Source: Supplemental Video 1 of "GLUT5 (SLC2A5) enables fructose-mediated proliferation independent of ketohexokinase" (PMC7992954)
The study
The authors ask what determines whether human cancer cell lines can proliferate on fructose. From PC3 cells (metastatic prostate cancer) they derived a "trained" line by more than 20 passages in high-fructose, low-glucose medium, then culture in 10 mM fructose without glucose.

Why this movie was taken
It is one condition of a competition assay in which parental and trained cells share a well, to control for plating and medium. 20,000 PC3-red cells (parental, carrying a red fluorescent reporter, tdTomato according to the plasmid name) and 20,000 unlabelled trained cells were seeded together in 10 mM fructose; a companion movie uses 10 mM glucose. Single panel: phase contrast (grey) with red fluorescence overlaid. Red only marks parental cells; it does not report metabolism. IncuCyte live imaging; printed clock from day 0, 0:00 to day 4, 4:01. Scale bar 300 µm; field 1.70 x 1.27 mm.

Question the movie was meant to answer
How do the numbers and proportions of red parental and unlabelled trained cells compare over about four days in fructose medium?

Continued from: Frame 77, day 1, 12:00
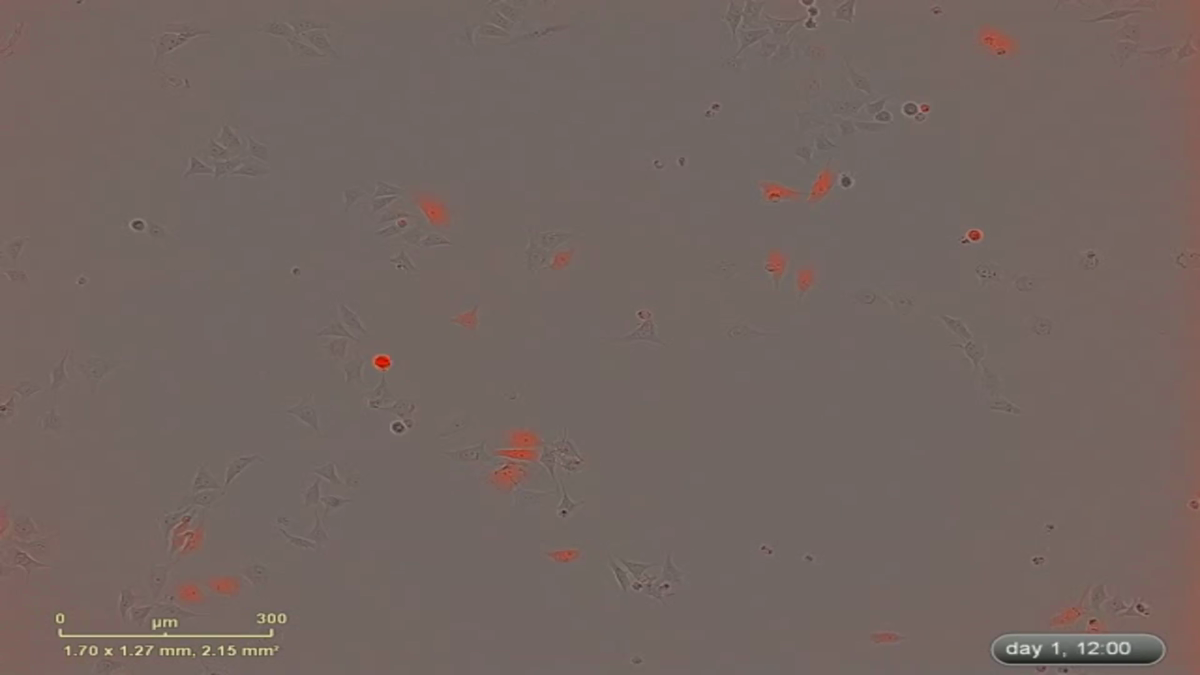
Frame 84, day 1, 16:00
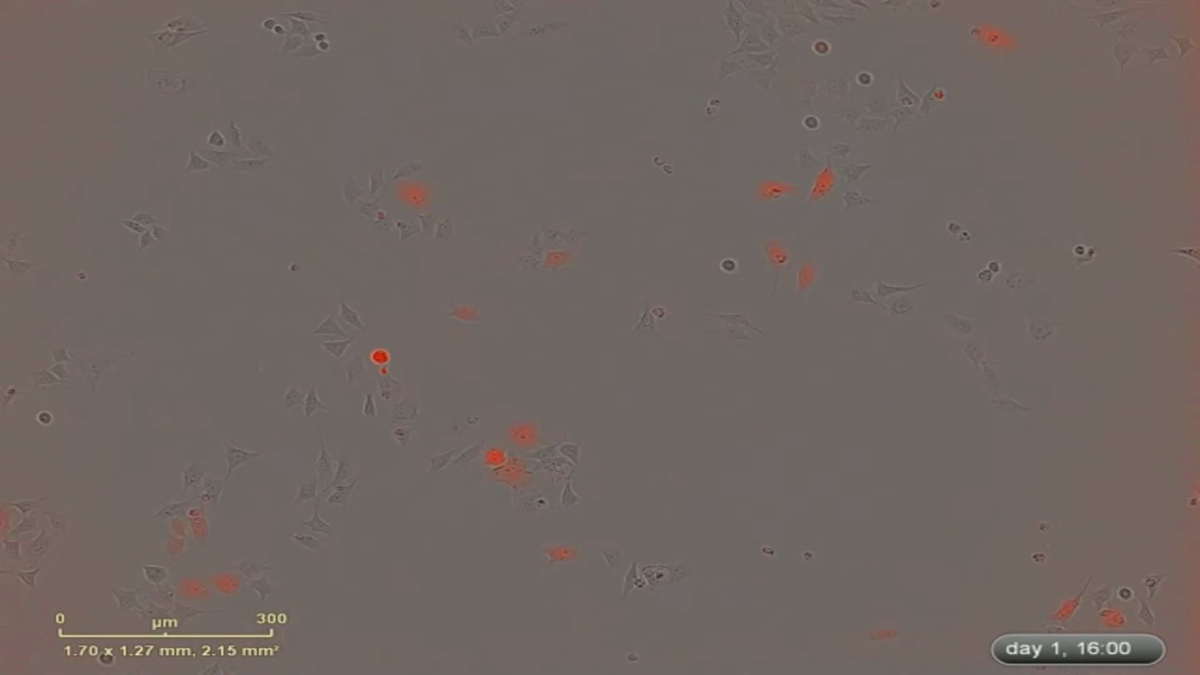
Trained cells keep completing divisions and starting new ones, while parental cells merely hold their number, a loss being matched by small gains. Beside the upper parental pair, a rounded trained cell has given way to spread cells, probably daughters. Another rounded cell and its neighbour have become a cluster of about four, and a lone flat cell seems to have become an adjoining pair. Several more trained cells have rounded or formed compact doublets, consistent with unsynchronised entry into mitosis, so fructose-derived carbon is probably still supporting the cycle.

The large tdTomato-positive sphere has neither divided nor become a ghost. It now has a small labelled body beside it, perhaps a shed fragment. Four hours rounded is long for normal mitosis, so mitotic delay or approaching death are likelier. The middle cell of the central trio has also contracted; its fate is open. An isolated rounded parental cell has lost its signal, leaving dark bodies nearby, as expected after lysis. In the lower-left parental group, what was a pair at 8:01 now shows three attached cells, probably after a division. Most flat parental cells persist, which fits survival with slow or rare proliferation.

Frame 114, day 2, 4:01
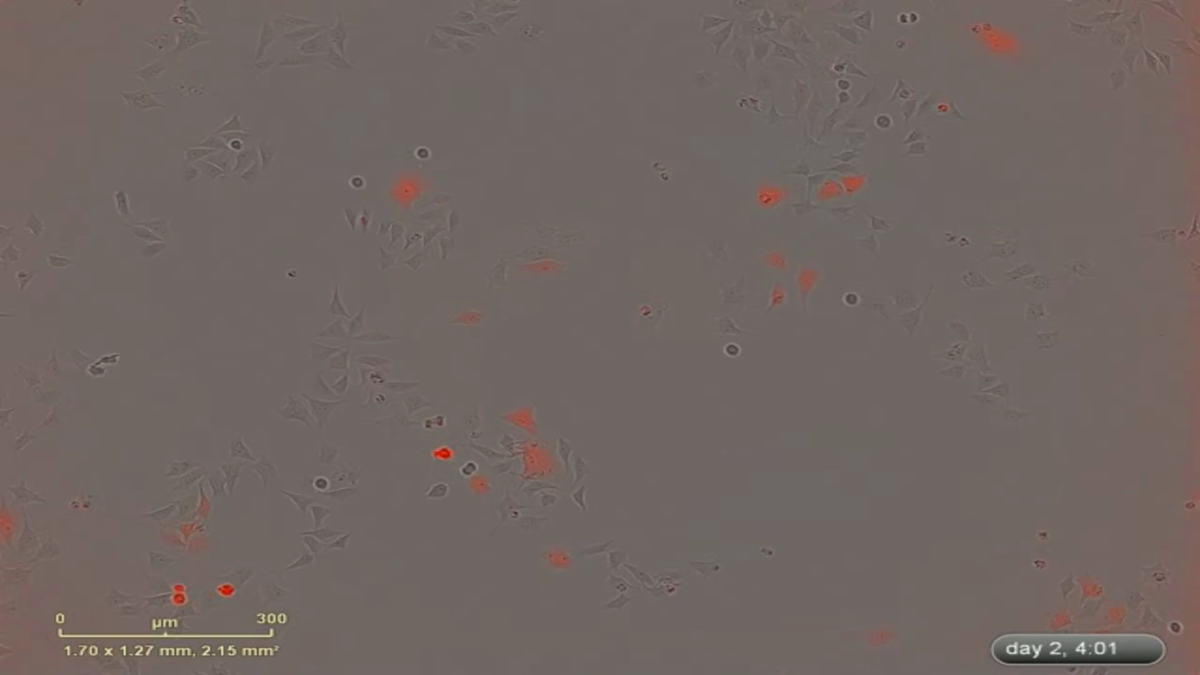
Trained cells are expanding into families, and parental numbers have turned upward, because a few parental groups divide while others still lose cells. Beneath the upper parental cell, several trained neighbours rounded together by day 2, 1:11 and by 4:01 had become a group of narrow cells, as expected if sisters still share cycle timing. Repeated division this late makes sustained fructose use more likely. Trained cells can die too: one broke into a rosette of dark bodies by day 1, 20:00.

Parental cells are not uniformly arrested, as I had leaned towards. In the lower-right group, two large flat tdTomato-positive cells at day 1, 20:00 became at least four smaller ones by 0:00, and the lower-left group reached four. One of the right-hand cells formed a doublet at 0:00 that opened into two attached cells, and its upper neighbour also appears to have become two. Limited fructose use, glutamine or traces released by neighbours could fund this cycling.

The large labelled sphere stayed rounded through 0:00, then gave way to dark remnants by 1:11, so delayed death was its outcome. The contracted trio member apparently divided, but one probable daughter blebbed and stayed compact, suggesting division can precede failure. Two flat parental cells near the lower edge have rounded, and one is now a doublet of uncertain fate.

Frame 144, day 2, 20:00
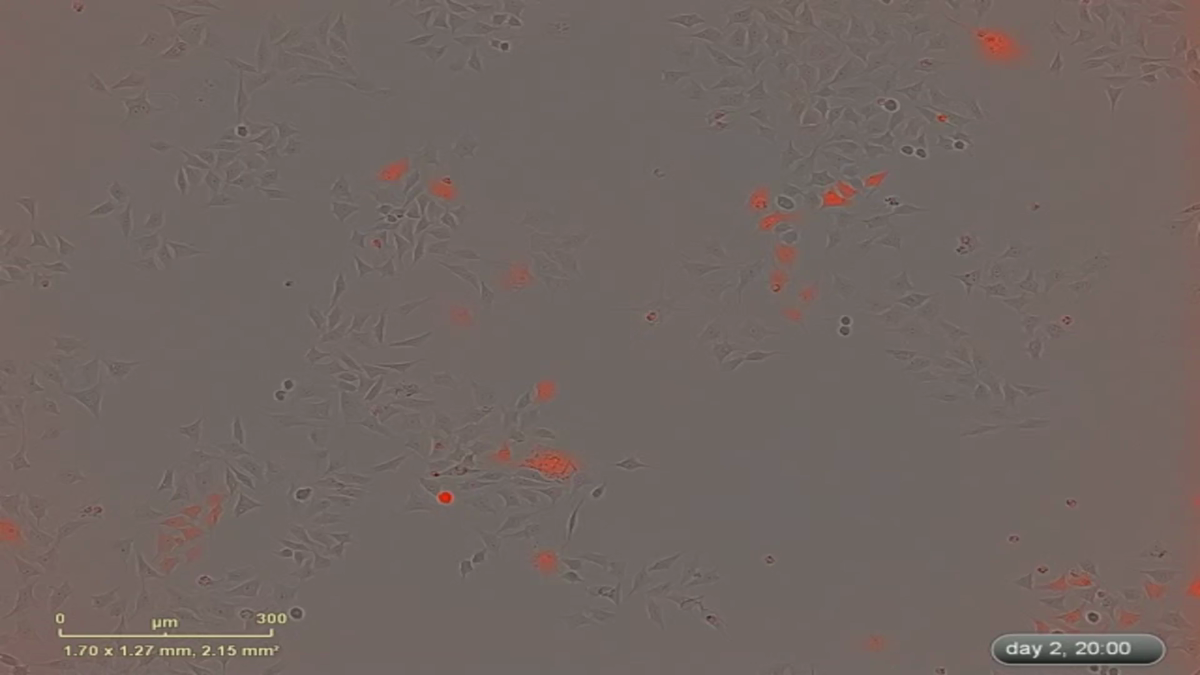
Parental survivors now divide often enough to outpace their losses, rising from about 26 to 34 cells, but trained cells still pull further ahead. The flat upper-left tdTomato-positive cell rounded by 16:00 and became two spread cells by 20:00. Another, beside the upper-right parental pair, rounded at 8:01 and left two attached cells by 12:00. A member of the former trio below also appears to have divided. The lower-left group roughly doubled from four to about eight, passing through a doublet at 8:01 and a sphere at 16:00. My day 1 leaning towards arrest therefore fails for these cells. Early death may have spared a fraction with some fructose entry or hexokinase flux, though glutamine or nutrients from neighbours could also support them.

Death continues. The rounded parental cells near the lower edge, including the doublet, leave no healthy pair in place, only a dark, faintly labelled remnant. A bright sphere left of the large, flat parental cell was lost by 12:00. That large cell persists undivided, perhaps polyploid or senescent.

Trained families meanwhile fill in and begin to merge, with rounded cells and doublets throughout, as expected if fructose is sustaining biosynthesis and substrate is not yet limiting.

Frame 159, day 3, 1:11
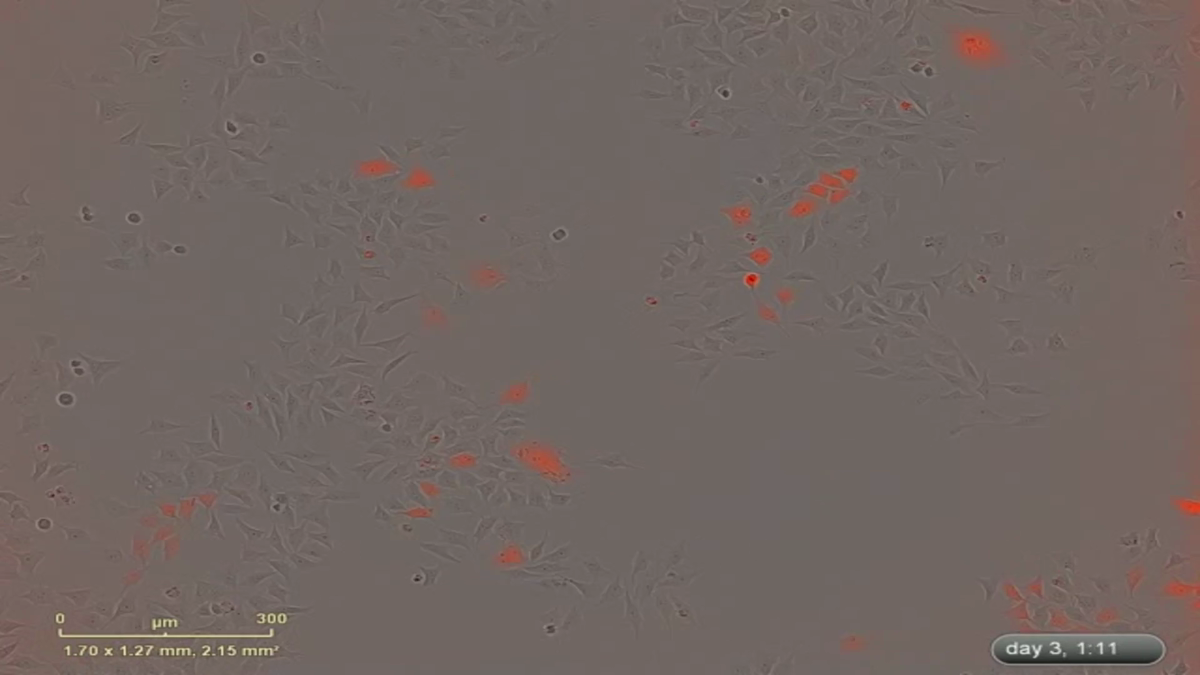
Both populations are completing divisions within these five hours, but the trained cells keep the lead because far more of them are cycling. The brightest tdTomato-positive sphere, below the large flat parental cell, became two adjoining cells by day 3, 0:00, and they have since elongated and spread. It was therefore mitotic rather than dying, and its daughters have enough energy to re-form adhesions. The upper-right parental family has grown to about five cells, probably through at least one division plus a neighbour crawling in. Another parental cell below it contracted by 0:00 and is now a bright sphere, so mitosis and death both remain possible.

Among trained cells, the compact doublet and rounded neighbours right of these parental cells have given way to spread cells. A nearby rounded trained cell seems to have left a small narrow-celled group.

Low fructose flux, glutamine or shared metabolites could fund parental cycling. The large flat cell still has not divided, consistent with polyploidy or senescence.

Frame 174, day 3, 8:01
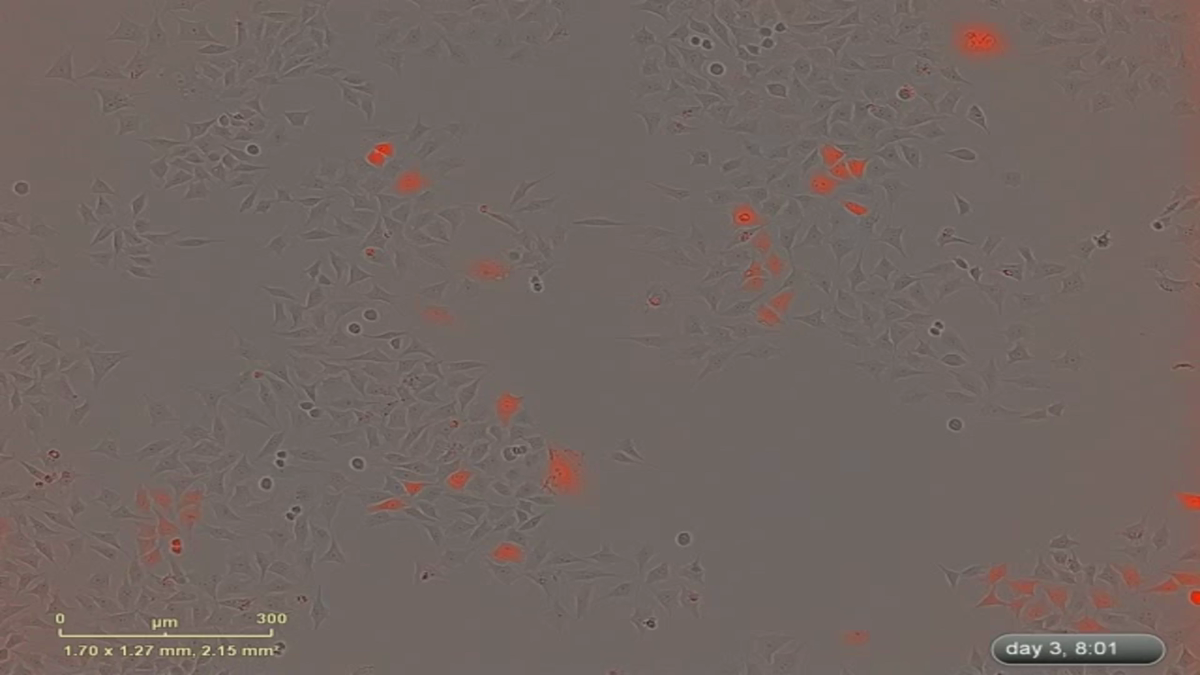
Both populations are still cycling, but the trained cells have many more mitoses under way. The bright tdTomato-positive sphere below the upper-right family gave way by day 3, 4:01 to dimmer, attached cells; it and the cell above it were probably replaced by about four. That favours mitosis over death, and the dimming fits flattening and partition of the reporter between daughters rather than leakage. By 8:01 one upper-left parental cell is a tight doublet, probably in cytokinesis. A compact doublet in the lower-left family and the newly rounded cell left of the upper-right family could be dividing or failing. The large flat cell remains undivided.

Among trained cells, the rounded cells at far left became a radiating group, and most of those beneath the large parental cell flattened. Fresh spheres and doublets appear across the trained families. Fructose-fed biosynthesis probably sustains this pace, and open substrate remains. Parental cycling seems to depend on a scarcer supply, or on the few cells that survived early death.

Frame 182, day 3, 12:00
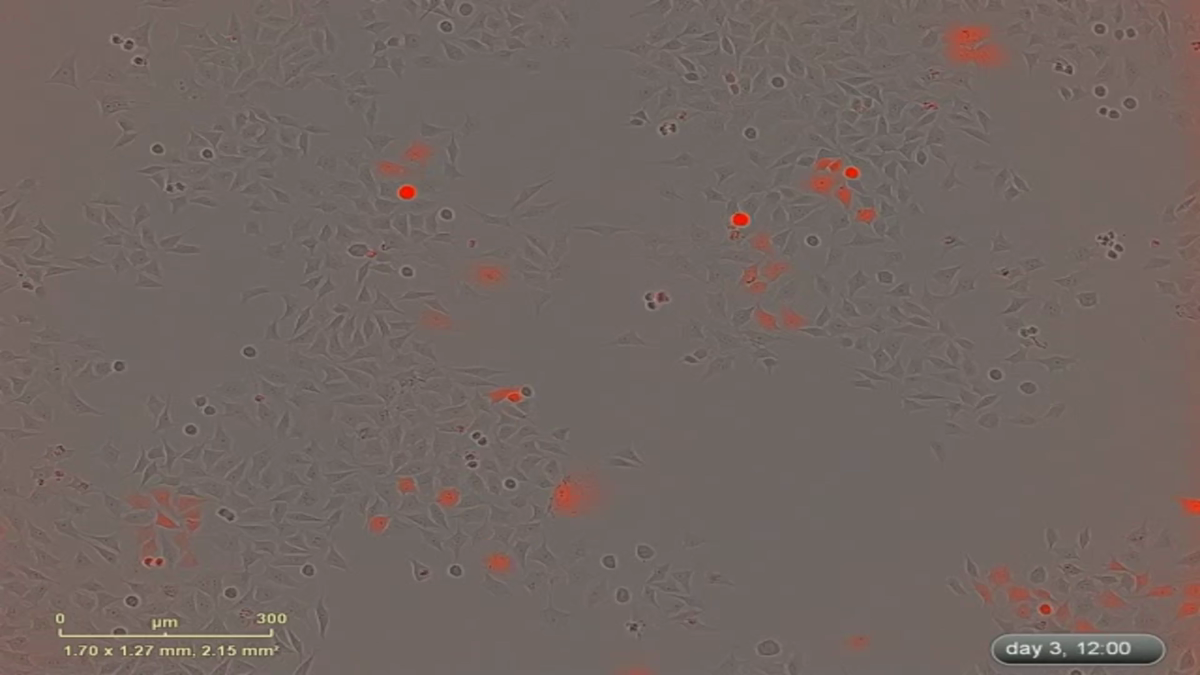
Both populations are still dividing, with trained cells keeping the larger dividing pool. The upper-left tdTomato-positive doublet has opened into two dimmer, spread cells, confirming cytokinesis. The flat cell beside it is now a bright sphere, as are one member of the upper-right family, the cell left of that family and one in the lower-right family. They are probably entering mitosis, although death has begun this way too. A large parental cell at the top edge seems to have become two, and the smaller parental cell above the central large flat one now appears as two adjoining bodies, whereas the large flat one remains undivided. In the lower-left family, attached cells now stand where the earlier doublet was, and a new doublet has formed at the family's margin.

Among trained cells, the doublet beside a faint parental cell has given way to spread cells, and more spheres and doublets are scattered through the families. Continued fructose use probably supports this. An isolated rounded cell bearing a small labelled body has become a cluster of compact bodies, either an abnormal division carrying parental debris or fragmentation.

Parental survivors clearly retain biosynthetic capacity; glutamine, limited fructose use or shared metabolites could supply it.

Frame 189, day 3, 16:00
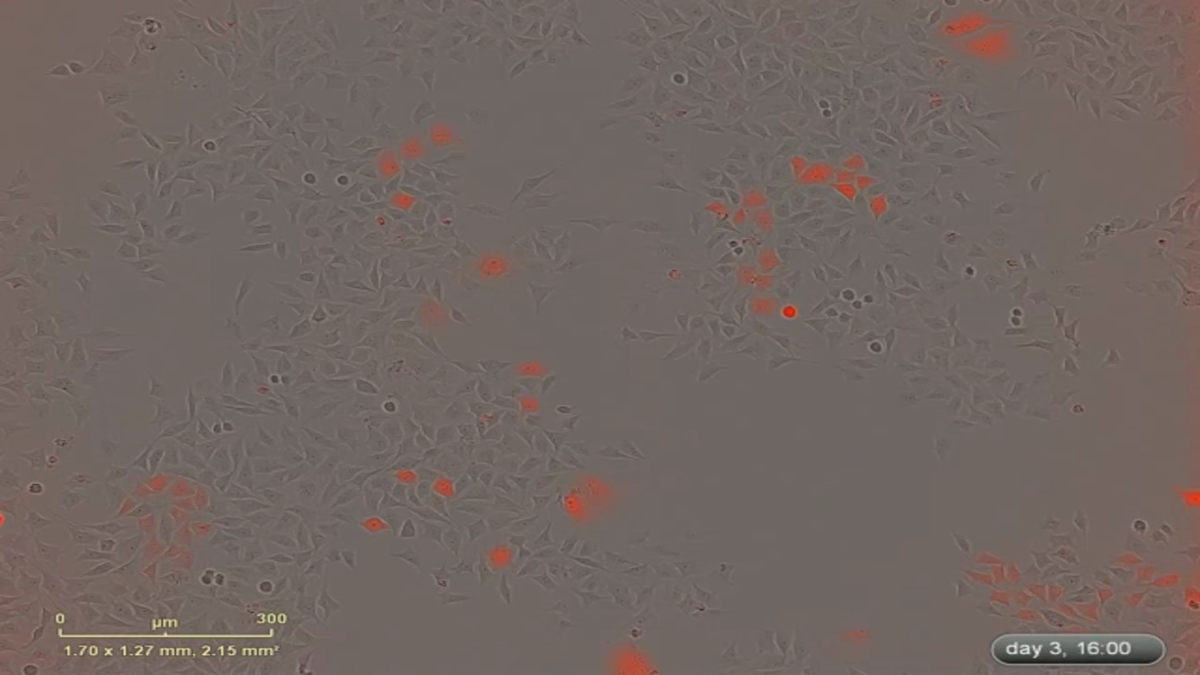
Parental survivors are completing several divisions within these four hours, rising from about 44 to nearly 60 cells, but trained cells still keep the larger dividing pool. Each of the four bright tdTomato-positive spheres has given way to flatter, dimmer attached cells. The upper-left family has grown from three to four, and the families around the other spheres also look larger, so these cells were mitotic rather than dying. The lower-left doublet has likewise left spread cells, favouring cytokinesis, and the two bodies above the large flat cell have parted into a separate pair. One flat cell at the foot of the upper-right group has now rounded, probably the next to divide.

Trained doublets and a sphere beside the central parental pair have flattened into their family, while others have newly rounded elsewhere, and families creep into the remaining bare substrate.

The compact cluster bearing labelled debris is reduced to a small labelled body; its unlabelled members could have detached or respread.

Surviving parental cells can therefore build biomass late in this medium, through limited fructose use, glutamine or shared metabolites. The large flat cell has not separated into two, but its label now concentrates in a compact lobe and a broader, dimmer one, as a binucleate cell or two overlapping cells might.

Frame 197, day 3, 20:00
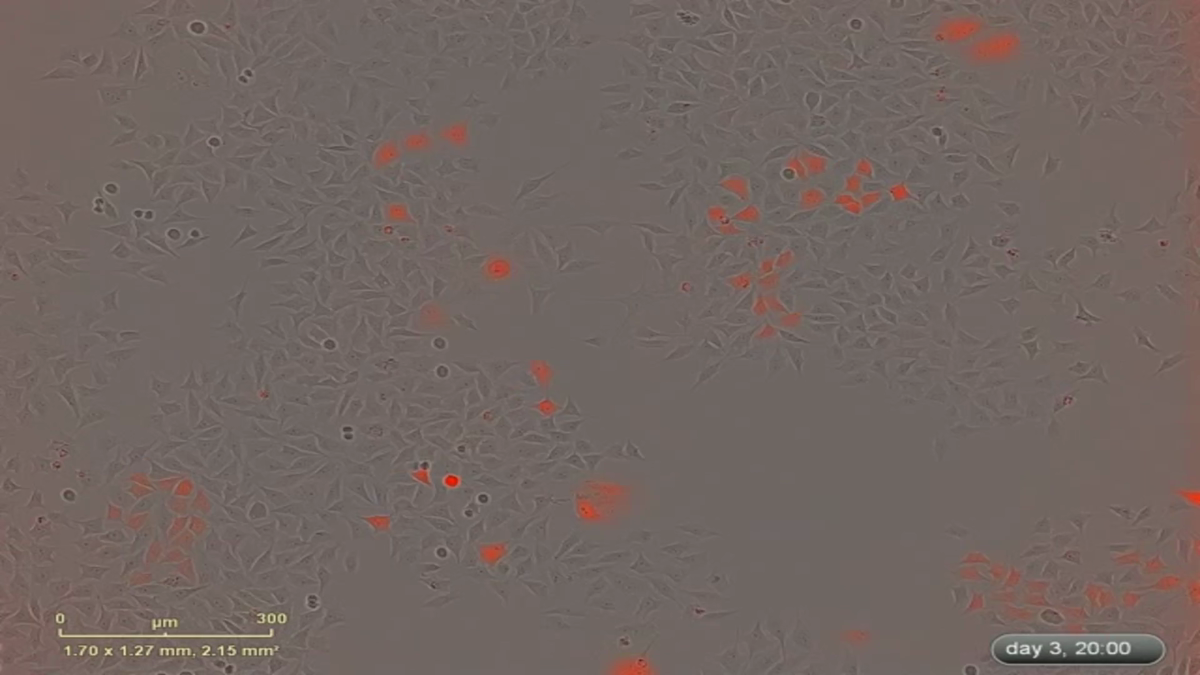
Both populations are still dividing, and the trained cells are adding more cells because more of them are in mitosis. The bright tdTomato-positive sphere at the foot of the upper-right group has given way to dimmer, flattened cells, probably its two daughters, as expected of mitosis rather than death. The parental family above it has loosened, its cells crawling apart, so these cells can fund motility as well as division. Left of the large flat cell, one member of a parental pair has rounded brightly, probably entering mitosis. The upper-left family stays at four. The large flat cell keeps its two unequal lobes without parting, so whether it is one cell or two overlapping ones stays open.

Among trained cells, the rounded cluster right of the dividing parental cell has flattened into its family, while a new group of spheres and doublets has appeared at the far upper left. Such local bursts suggest related cells with similar cycle timing. Fructose probably continues to supply their carbon, and the bare central area shows that space is not yet limiting overall.

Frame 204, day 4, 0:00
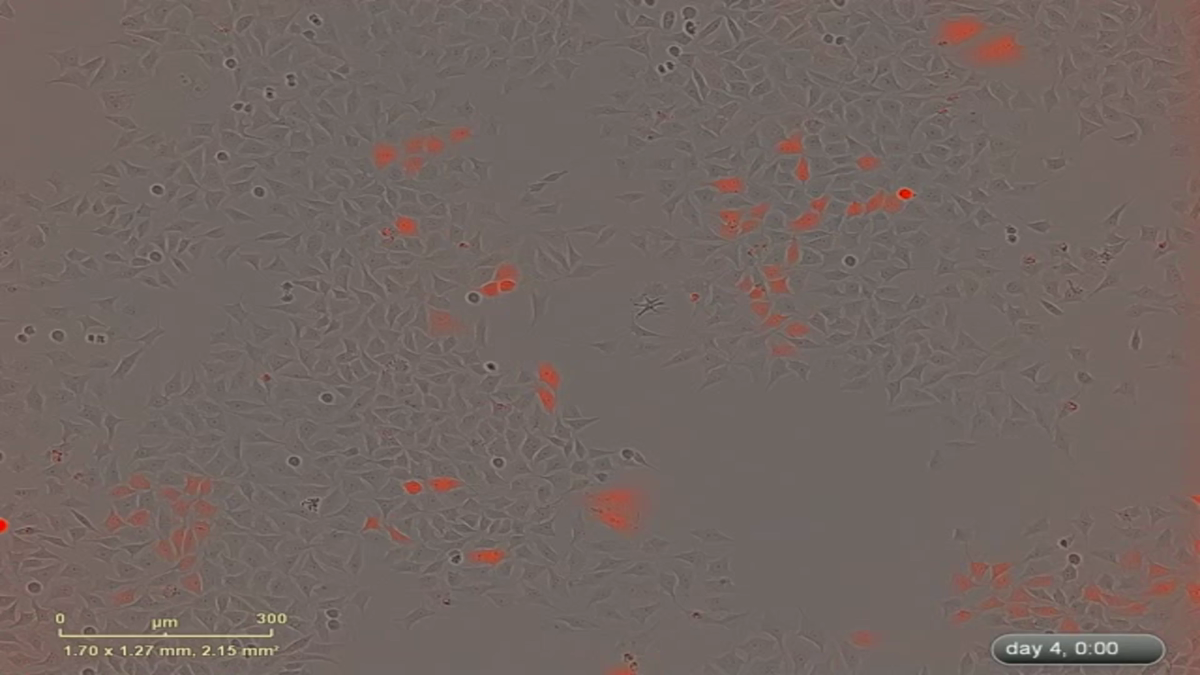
Both populations are still completing divisions, and trained cells keep the advantage because their dividing pool is far larger. The rounded trained group at far upper left has given way to flattened cells, while spheres and doublets have appeared in other families, including a cluster along the top. Such turnover fits mitosis and probably continuing biosynthesis from fructose.

Among tdTomato-positive cells, the bright sphere beside its partner appears to have flattened into a single wide cell, so it survived without a clear pair of daughters; cytokinesis may have failed, or it may have rounded only briefly. The single cell below has become two narrow ones. The upper-left family seems to have gained a member or two, and the large cell below it now appears to be two or three adjoining cells. One spread upper-right cell has rounded brightly, probably to divide. Parental survivors therefore still build biomass, by an unresolved fuel route, while the large flat cell shows two similar lobes that have not separated, as a binucleate cell would.

In the central gap, a dark, branched, unlabelled body now lies where a faint flat cell had been, possibly a trained cell that collapsed, although settled debris could look similar.

